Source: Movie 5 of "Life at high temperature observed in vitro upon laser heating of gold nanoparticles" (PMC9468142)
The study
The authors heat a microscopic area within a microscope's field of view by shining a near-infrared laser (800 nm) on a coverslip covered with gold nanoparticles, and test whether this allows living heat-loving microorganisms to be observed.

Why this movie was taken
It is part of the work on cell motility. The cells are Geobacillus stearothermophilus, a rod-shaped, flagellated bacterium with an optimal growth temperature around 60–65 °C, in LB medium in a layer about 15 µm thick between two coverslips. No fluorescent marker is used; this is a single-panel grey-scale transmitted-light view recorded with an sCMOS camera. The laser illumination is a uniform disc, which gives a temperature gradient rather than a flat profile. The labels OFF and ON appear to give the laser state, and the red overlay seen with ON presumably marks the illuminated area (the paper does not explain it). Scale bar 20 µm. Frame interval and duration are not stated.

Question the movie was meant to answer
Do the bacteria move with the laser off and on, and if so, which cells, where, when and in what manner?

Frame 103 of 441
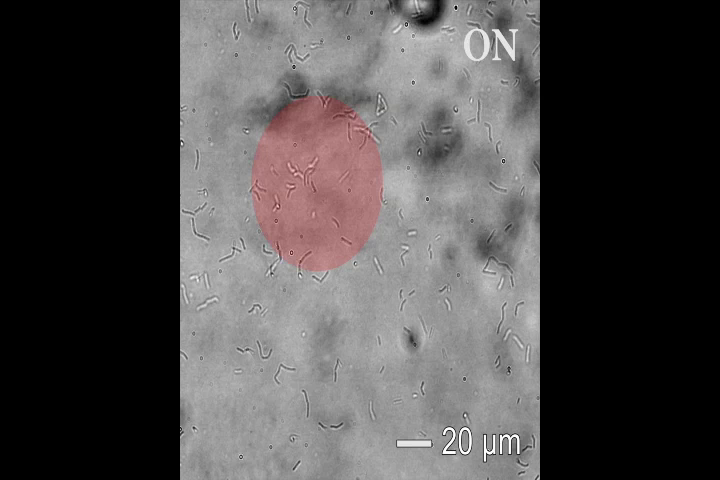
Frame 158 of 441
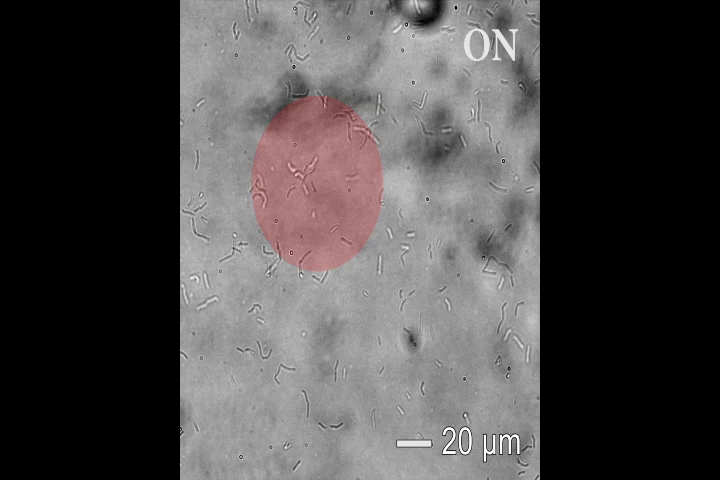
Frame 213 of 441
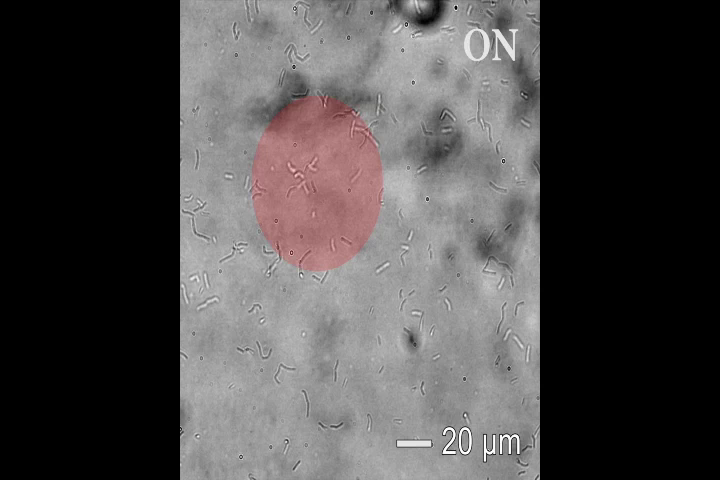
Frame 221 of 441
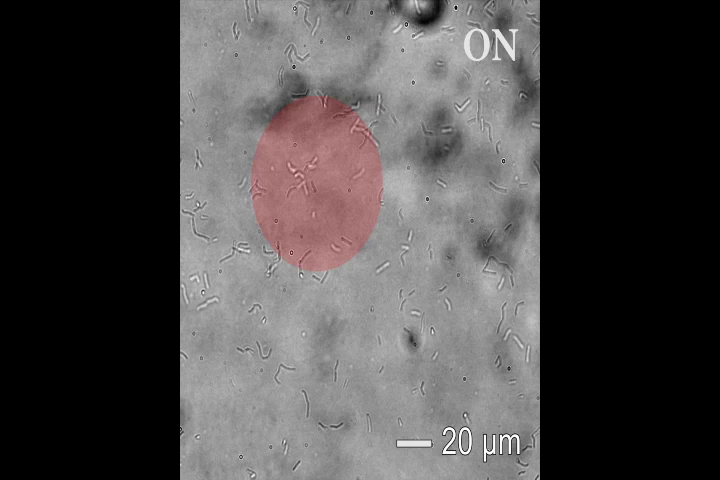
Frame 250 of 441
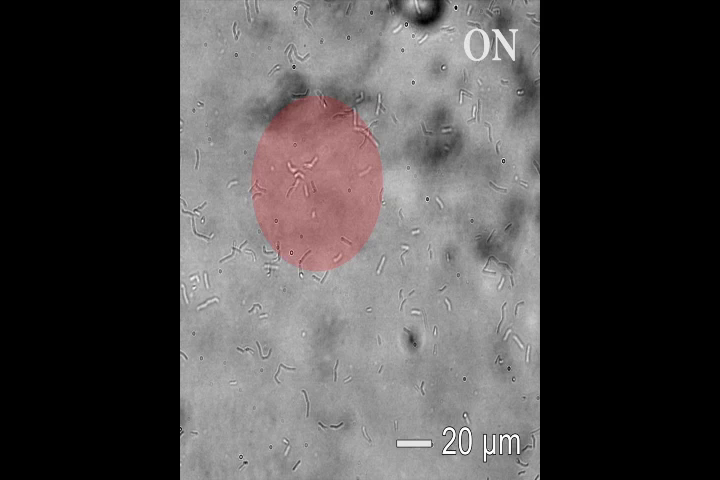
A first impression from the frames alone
Cells that do not swim creep steadily outward from the heated disc in several directions. Seen: with the laser off, the rod right of the central group and the small lower-left body stay within a few micrometres of their places. With it on, four bodies move slowly and almost radially outward. One goes right toward and past the edge (about 103-315), one down and out (about 158-327), one left (about 213-441, roughly 27 µm), and one down-left (about 103-221, roughly 20 µm). By eye this is about 0.1-0.2 µm per frame, against about 2 µm per frame for swimmers. The left-hand rod often lies crosswise to its path or nearly end-on, and seems slower farther out. Inference: this is a second, passive heat response (thermophoresis, thermo-osmosis along the gold or slow flow) beneath the swimming. It could explain why free cells leave the disc and are not replaced. My notes used inward and outward swimming to argue against an outward push, but that argument applies to swimmers and not to these cells.

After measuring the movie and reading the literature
Loose bacteria creep outward from the heated spot
In one movie, 12 of 12 slow track pieces (about 8-10 bacteria) that travelled more than 12 µm near a laser-heated disc went outward; the likely but untested cause is a push from hot to cold, which the authors already describe for loose cells.

The tests that would name the cause (killed cells, beads at several depths, laser off again) are absent from this movie and cannot be run. What follows is a seen motion and an inferred force.

The movie shows heated Geobacillus swimming. The first reader noticed a second, slower motion: loose, non-swimming cells creep away from the heated disc. In this one movie that is there.

I corrected the sideways squeeze, confirmed the field does not drift, and tracked moving bodies. All four named bodies behave much as described; the left-hand rod goes from 27 to 70 µm from the disc centre. Of slow track pieces starting within 80 µm and covering more than 12 µm, 12 of 12 go outward, from about 8-10 bodies; 15 of 16 do so above 8 µm. In equal windows, outward shifts over 3 µm occur in 42 of 131 laser-on and 0 of 17 laser-off body-windows. The fitted origin lies within about 4 µm of the disc centre, with a loose interval.

Some results weaken it. Short laser-off tracks (4-7 µm) were also mostly outward, 9 of 11; past 100 µm laser-off drift exceeds laser-on; two inner laser-on intervals include zero; one inner track of 12 µm went inward; and mean speed does not peak clearly at the rim. I therefore claim heat-linked drift only within 80 µm.

Swimmers point along their path (0.89), the drifting rods hardly do (0.13, 15 tracks), so most are probably carried or pushed, though a few are partly aligned.

The force is not shown. Matching Fig. 5b to frames gives about 5-6 frames per second, hence 0.3-1.2 µm/s, reasonable for thermophoresis in the gradient of Fig. S3. Thermo-osmotic flow near heated gold has been measured as inward at the surface and convection should be weak in 15 µm, but depth is unknown, so outward flow higher up is not excluded.

The paper already says loose bacteria drift out of view by thermophoresis when the laser goes on, cites Movie M2, and warns against confusing this with swimming. M2 fits by eye; M1 shows no clear outward shift. In what I read, the drift in Movie 5 is not pointed out or measured, and the text says other cells 'remain still'. Fig. S4 was not opened.

Verdict: a sound observation, physically ordinary and anticipated by the authors. What remains is a number and a caution when scoring swimming.

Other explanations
1. Thermo-osmotic slip along hot gold: measured as inward to the hot spot near a gold film (PMC8813924), the wrong sign near the bottom; an outward return flow higher up is possible. About 15%, untested because depth is unknown.
2. Buoyant convection: the paper says it can be avoided when the liquid is thinner than the beam (15 against 80 µm); my scaling gives at most about 0.2 µm/s. About 5%.
3. Slow swimming or negative thermotaxis: axes nearly random, but a few tracks are partly aligned. About 7%.
4. Drift, heat-lens shift or tracking error: registration stable, rods visible by eye. About 2%.
5. Collisions or growth pushing: neither predicts a pattern centred on the disc. About 1%.

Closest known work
Nearest, opened: PMC9468142 (source): same organism, set-up and proposed cause, outward drift of non-adherent cells. What is left as new is only the speed, direction count and rod orientation in M5. PMC8813924 (opened, passages): heated gold film, thermo-osmotic flow inward near the surface, polystyrene particles repelled by thermophoresis; nanoparticles, not bacteria. Not opened, search abstracts only: PMC8367256 (E. coli accumulate at a heated plasmonic fibre, the opposite outcome), PMC10447564 (opto-thermophoretic trapping), PMC11636517 (review).

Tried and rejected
Stage or optical drift (registration flat). Choice of only four bodies: repeated with all automatic tracks. Longer ON than OFF: repeated in equal windows. Assumed centre: fitted freely. Slow swimming: rod orientation, with swimmers as positive control. Heat-driven drift beyond 100 µm: not accepted, OFF shows as much. M1-M3 not tracked, 5 min interval too coarse. Limits: one movie, background subtraction favours cells that move, tracks fragment, few inner OFF bodies (8-9 per window), frame rate inferred by eye.

